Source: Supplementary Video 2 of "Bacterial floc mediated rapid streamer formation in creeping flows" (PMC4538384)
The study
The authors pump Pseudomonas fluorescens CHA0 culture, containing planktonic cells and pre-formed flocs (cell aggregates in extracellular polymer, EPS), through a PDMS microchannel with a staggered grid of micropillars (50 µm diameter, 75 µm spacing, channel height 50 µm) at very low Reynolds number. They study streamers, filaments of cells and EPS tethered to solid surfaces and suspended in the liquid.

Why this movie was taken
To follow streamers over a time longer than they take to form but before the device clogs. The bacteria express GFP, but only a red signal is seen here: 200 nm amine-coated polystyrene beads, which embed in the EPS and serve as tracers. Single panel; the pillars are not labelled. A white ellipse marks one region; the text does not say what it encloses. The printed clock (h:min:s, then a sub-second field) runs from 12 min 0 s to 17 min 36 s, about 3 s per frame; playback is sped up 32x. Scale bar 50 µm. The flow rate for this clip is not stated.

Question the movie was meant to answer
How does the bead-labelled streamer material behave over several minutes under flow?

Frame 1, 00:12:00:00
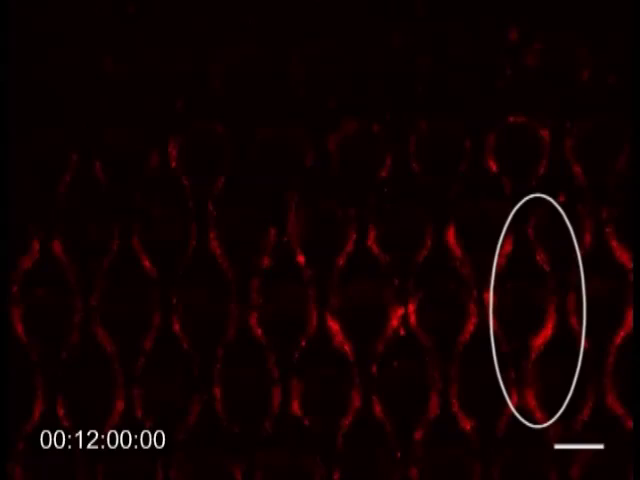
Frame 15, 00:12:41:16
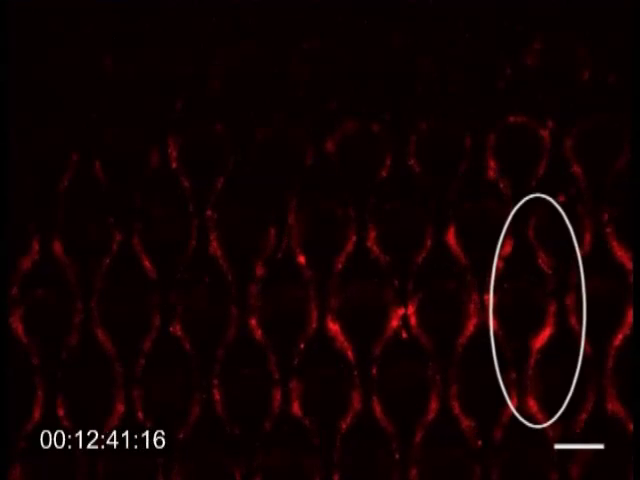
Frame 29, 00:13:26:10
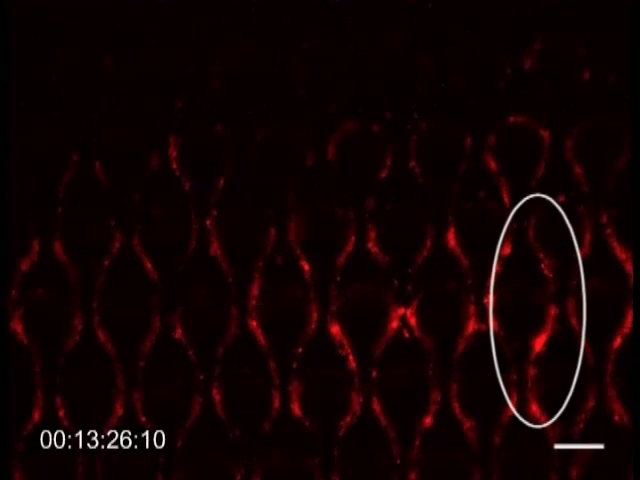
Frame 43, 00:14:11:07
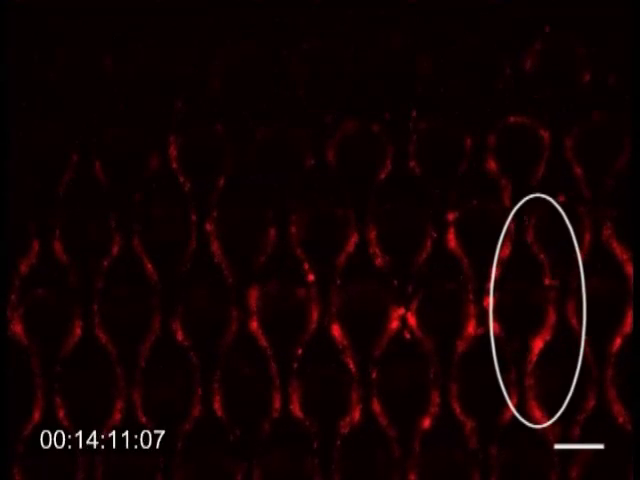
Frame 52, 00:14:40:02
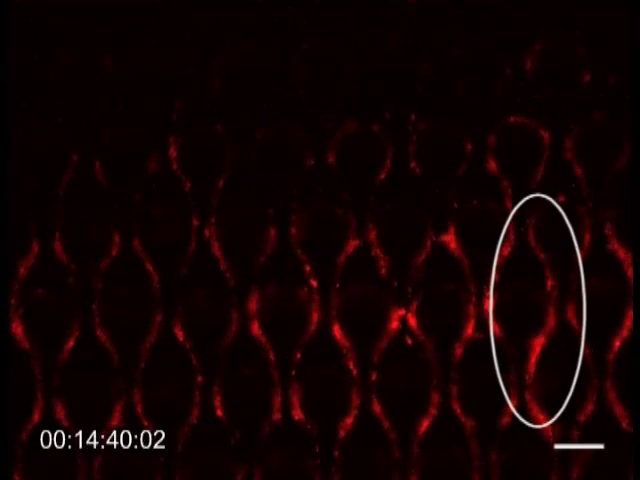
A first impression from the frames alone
Stretching evens the streamer out instead of necking it. Seen: the compact mass lengthens and slims over five minutes, its densest beads spread along it, and its leading end advances roughly 35 µm (notes) until it meets the segment below. The bead-poor stretches beside it do not visibly thin or break, and the strand ends smoother than it began. Established: in a simple yielding or viscous thread under tension, the thin parts carry the highest stress and usually neck first. Inference: the thin connectors may be stiffer than the mass, for example aligned or strain-hardened EPS, while the softer captured floc acts as a reservoir that is drawn out. That would explain how patchy streamers survive. Alternatives are new beads filling the faint stretches, or the larger mass simply feeling more drag. Bead signal is not true thickness.

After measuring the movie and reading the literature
Creeping streamer evens out; no stiff thin links
A bright clump in a bacterial filament spreads downstream over five minutes and fills the faint stretch below it, but across 15 filaments the faint stretches are not measurably stiffer than the bright ones; stretching depends on where material sits relative to the pillars, and bead signal also keeps rising.

What could not be tested comes first: bead glow is not thickness, there is no EPS or eDNA stain, beads flowed throughout, and all counts come from one compressed movie. Mechanism is therefore inferred.

Bead-labelled floc streamers here zigzag between pillar flanks. The first reader saw a bright mass lengthen, reach the segment below and smooth the strand, and proposed stiff thin connectors.

The spreading is real. A pillar-fixed ring stays within 0.2 px while the mass front moves 38 px (36-40 um), nearly all after frame 33. Axial unevenness falls in 14 of 15 strands. Parts of the description fail. The mass first compacts slightly, does not measurably slim, and its loss covers only about a third of the signal gained by the gap, so inflow or new beads contribute. Six of 30 faint spans do not brighten, and one connector in the far-right strand goes dim at frames 99-100.

The stiffness idea is not supported. Strain rate is unrelated to bead brightness (Spearman 0.018), also after allowing for pillar position (p=0.68). It does depend on position: it is higher just past a flank than before the next row in 13 of 15 strands (p=0.0009). Because I chose the zones after seeing the profile, I checked them on separate pillar periods, early and late halves, without the codec refresh and step, against phase-shifted data (p=0.0017) and on held-out strands; all agree. Extension is seen in 14 of 15, contraction in only 11.

In the highlighted strand the faint stretch strained faster than the mass during frames 1-36 (5.0 versus 1.3 x10^-3/s), the refutation the reader asked for. That does not generalise: in all strands it is 14 of 29. The fair statement is that spans are not detectably stiffer, not that they are softer. A modest difference remains possible because density and position are confounded.

I infer that the mass spreads because it leaves a slow flank for an extending zone, and that faint material moves on, bunches near the next flank and is refilled. The source paper's attachment histogram fits the position of the dense bands.

The video codec freezes most pixels between frames, and an array-wide step occurs at frames 98-100.

The source paper reports the creep at a single point (Fig. 6), not this redistribution. The 2016 follow-up with the same beads reports hardening and common necking failure, so 'evens out instead of necking' is no general rule. What is left as new is a pillar-phase map of creep, a modest result plausible from flow geometry. Raw-frame tracking with beads switched off would decide.

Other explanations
1) Stiff or strain-hardened connectors with a soft floc reservoir (the reader's): about 8%. For: hardening during creep reported in a similar system (PMC4997318). Against: this predicts spans straining less than bands. Spans strained faster than the dense core in 20/29 span-band pairs over the whole movie (p=0.048, uncorrected), 15/27 in frames 1-36 (p=0.21), and faster than the band tail in 18/30 (p=0.21) and 14/29 (p=0.63): no sign of stiffer spans, but no firm proof of softer ones. In the highlighted strand the span strained at 5.0 versus 1.3 x10^-3/s in the mass, frames 1-36: this meets the reader's refutation criterion in 1 strand, but does not generalise (14/29).
2) New beads alone fill the gaps: about 10%. For: signal rises in 15/15 strands and 24/30 spans; budget does not close. Against: the front and features are tracked downstream and the mass loses signal.
3) Larger mass feels more drag: about 5%; drag was not measured and density does not predict strain.
4) Codec/focus artefact for the whole effect: about 2%; the shift spans dozens of frames and the phase pattern survives removing the refresh and the step.

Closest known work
PMC4538384 (source, opened): steady creep of bead-labelled streamers at one point; no spatial map. PMC4997318 (Biswas 2016, passages opened), nearest: P. fluorescens and P. aeruginosa floc streamers, same 200 nm beads, pillars 10 um apart, U=8.9e-4 m/s; creep with a fall in strain rate read as 'substantial hardening', then localized necking called 'common and widespread'. Same: bead-tracked creep, hardening idea. Differs: ends in necking, pairs tracked across the failure zone. It argues against a general 'evens out instead of necking'. Left as new: the pillar-phase map of strain and the lack of a density effect, in one movie. PMC8526168 (passages opened): simulated streamer growth by capture of flowing cells; no bead redistribution in the passages read. PMC10710452 (passages opened): eDNA streamers, no strain data in the passages read; cites a streamer rheology platform (Savorana 2022) that I did not open.

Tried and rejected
Stage drift: whole-field correlation gave 1.9 px, but a pillar-fixed ring stays within 0.2 px, so I read the 1.9 px as streamer creep. First axis tracing jumped to a neighbouring strand (frames ~65-85); replaced by a fixed path. Tracking controls: static kymograph 0.001+-0.013 px/frame, injected stretch 0.003 recovered as 0.0028. Edge-based log-strain of mass and gap (-4.4 and +2.0 x10^-3/s, frames 1-36) depends on threshold and is not material strain. Within-phase density-strain correlation across strands has no consistent sign, -0.29 to 0.60. Strain in spans versus cores by strand median: 0.46 versus 0.01 x10^-3/s, 9/15, p=0.36. The 318-335 window in the mass gave -7.9 x10^-3/s, which I consider unreliable. Generalising 'connector strains faster than mass' from the highlighted strand was rejected: 14/29.

